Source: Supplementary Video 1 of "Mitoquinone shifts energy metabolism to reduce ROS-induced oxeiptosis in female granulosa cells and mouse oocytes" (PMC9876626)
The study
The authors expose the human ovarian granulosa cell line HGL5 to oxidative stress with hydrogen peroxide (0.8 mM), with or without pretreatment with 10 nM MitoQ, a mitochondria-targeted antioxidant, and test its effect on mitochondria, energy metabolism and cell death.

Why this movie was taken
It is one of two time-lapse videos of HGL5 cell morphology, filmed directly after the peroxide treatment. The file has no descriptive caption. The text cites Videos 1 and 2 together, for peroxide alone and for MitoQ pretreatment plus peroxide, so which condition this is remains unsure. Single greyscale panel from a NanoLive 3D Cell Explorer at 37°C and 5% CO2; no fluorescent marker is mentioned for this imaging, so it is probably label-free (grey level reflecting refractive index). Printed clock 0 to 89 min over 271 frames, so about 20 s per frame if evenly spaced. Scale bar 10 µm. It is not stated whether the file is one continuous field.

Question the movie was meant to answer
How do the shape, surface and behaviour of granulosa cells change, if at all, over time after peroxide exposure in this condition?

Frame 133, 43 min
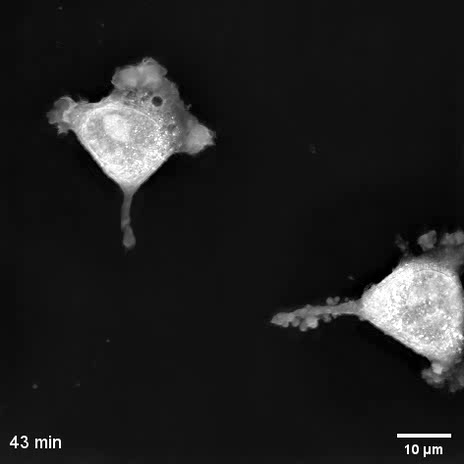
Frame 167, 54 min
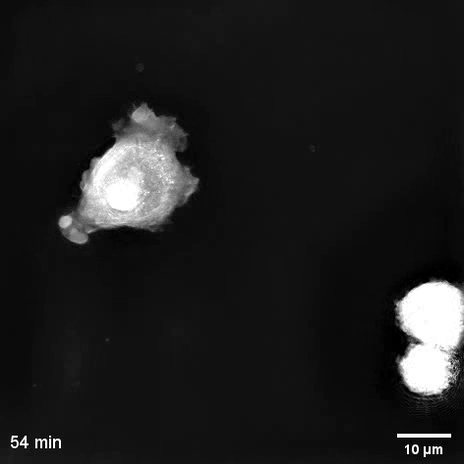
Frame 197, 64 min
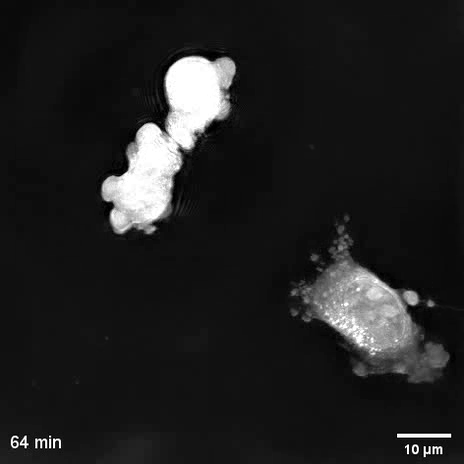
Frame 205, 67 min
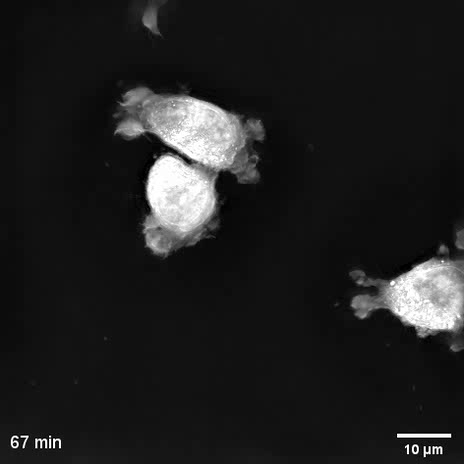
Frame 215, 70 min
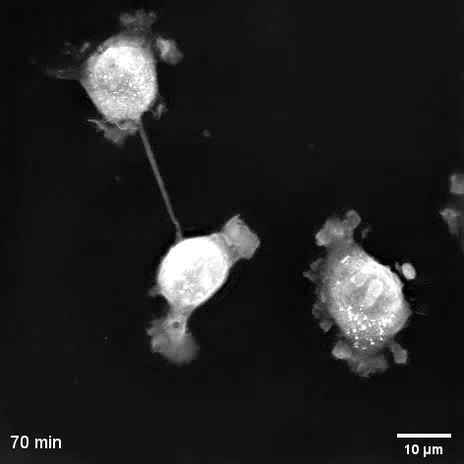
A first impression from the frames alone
Mitosis runs too fast for the printed clock, so the time base is probably compressed several-fold. The upper cell's sphere stage lasts about five clock minutes, and cleavage to respread daughters takes about three more. Human mitosis normally takes tens of minutes to more than an hour, and postmitotic spreading is also slower. Body movements above 10 µm in two clock minutes and whole-cell disappearance in one frame point the same way. If real spacing is minutes per frame, the film covers hours. That changes every rate quoted and makes the absence of lysis much more meaningful.

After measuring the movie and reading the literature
Movie clock runs too slow for real divisions
Both cells seen dividing in this film (2 of 2) stay round for only three to six minutes by the printed clock, far less than human cells normally need, so the printed 89 minutes probably stands for several hours, although the original recording times are not available to prove it.

What cannot be tested comes first: the raw timestamps and the normal length of mitosis in HGL5 are not available. One test also came out partly against the idea. Coarse lobes on the cell surface stay correlated for one to three frames (0.41, then about 0.25 and 0.13), which a true 20 s interval could produce with blebs lasting one to two minutes. Only fine outline detail is lost within one frame. Blebbing therefore does not decide the matter.

The divisions do most of the work. Figure 3D identifies this film as MitoQ plus peroxide. Two cells divide, and both are too fast by the clock (2 of 2). The upper one is a smooth sphere for 17 frames, elongates at frame 194 and is deeply cleaved at 196; its daughters respread, joined by a bridge. The right-hand one, clipped by the frame edge, is a sphere for ten frames and two bodies one or two frames later. That is 5.6 and 3.3 clock minutes of rounding and under a minute of cleavage. Published means are 39-45 minutes for mitosis, 31 with Mad2 depleted, and a 15-minute half-time for the HeLa furrow.

The stamp is arithmetic: floor(0.33 x (frame-1)), with the same pattern in Video 2. That shows a typed interval, not by itself a wrong one. At the same nominal spacing Video 1 changes much more per frame than Video 2 (lag-1 overlap about 0.7 against 0.97), but Video 2's cells are dying, so this is weak support. No clear change of interval appears within Video 1.

Inference: the clock is compressed at least three-fold (about 90%). Sphere stages suggest 1.8-4.5 minutes per frame and cleavage 5-8; these disagree somewhat, so I give 2-8 minutes, 9-36 hours, with only about 60% confidence. How the stamp came to be wrong is unknown. One of the reader's supporting points fails: the departing cell leaves over several frames.

The consequence is for reading Figure 3D, not new cell biology. Its two rows are probably not time-matched, its '60 min' panel is the 68-minute frame, and its 25 µm bar is about 10 µm by the movie's bar. Hours-long survival and division after peroxide would follow only if filming truly began at treatment, and one field without a matched control cannot establish it.

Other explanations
1. Clock right, HGL5 mitosis really 3-6 min: about 3%. Against: 2 of 2 divisions beat even checkpoint-weakened cells. For: no HGL5 reference; coarse surface lobes persist as a 20 s clock could allow.
2. Not mitosis, but transient rounding or apoptotic splitting: about 2%. Against: two similar bodies both times; bridge and respreading in the upper cell.
3. Mild compression only, under 3-fold: about 5%. Fits surface persistence; fits mitosis poorly.
4. Long interval only in part of the film: about 10%, mostly within the main idea. Block medians of lag-1 overlap are 0.64-0.79 apart from f76-105 (0.62, 0.54), when little cell is in view, so no clear change of interval; but this test could miss a gap.
5. Filmed at 20 s and thinned before stamping: indistinguishable, same consequence.
6. Video 1 is simply livelier because its cells are healthy and Video 2's are dying: explains an unknown part of the between-film difference; cannot explain the divisions.
7. Stage drift: rejected for f83-97, at most 0.3 px/frame.

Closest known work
Nearest: PMC5077699 (opened): mitosis constant, about 45 min on average over seven human/mouse lines; same event, different cells, known interval. What is left as new is only that this published film's clock conflicts with it.
PMC9876626 (opened): the source; reports the mitosis, not its speed.
PMC1853238 (opened): HeLa furrow half-time 15.3 min.
PMC4632591 (opened): blebs expand 10-30 s, retract 1-2 min; this does not discriminate here.
PMC10551030 (opened): label-free mitosis films at 5 or 7 min/frame.
PMC12919655 (opened): NanoLive, related model, every 12.5 min for 16 h, 90 µm field; minutes-per-frame is usual practice there.
PMC3749163, PMC5253641 (opened): no usable duration found.
PMC13686540 (search abstract only): missing timestamps as a reproducibility problem. No correction or comment on this film turned up in the searches.

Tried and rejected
Blebs as a clock: dropped as support; my earlier 'almost every bleb replaced' was by eye and holds only for fine outline detail. With rotation search, Video 1 correlations at lag 20 are as high as at lags 2-5 (0.40, 0.33, 0.31 for modes >=4, >=8 no different), so that version has a high chance floor and is uninformative. Sub-sampling Video 2 (about 25 frames to reach Video 1's overlap) is not used to set the interval, because those cells are dying. Duplicate frames: none flagged. Dim frames: first test missed f3-5, visible in the supplied sheet; a 99th-percentile test finds f3-4 (and f91-100, when the field is nearly empty), so it still misses f5. First upper-sphere mask was too inclusive; re-measured. Chromosomes not readable inside spheres: display saturated. HGL5 doubling time and HGL5 films of known interval: none found. 'Whole-cell disappearance in one frame': rejected.

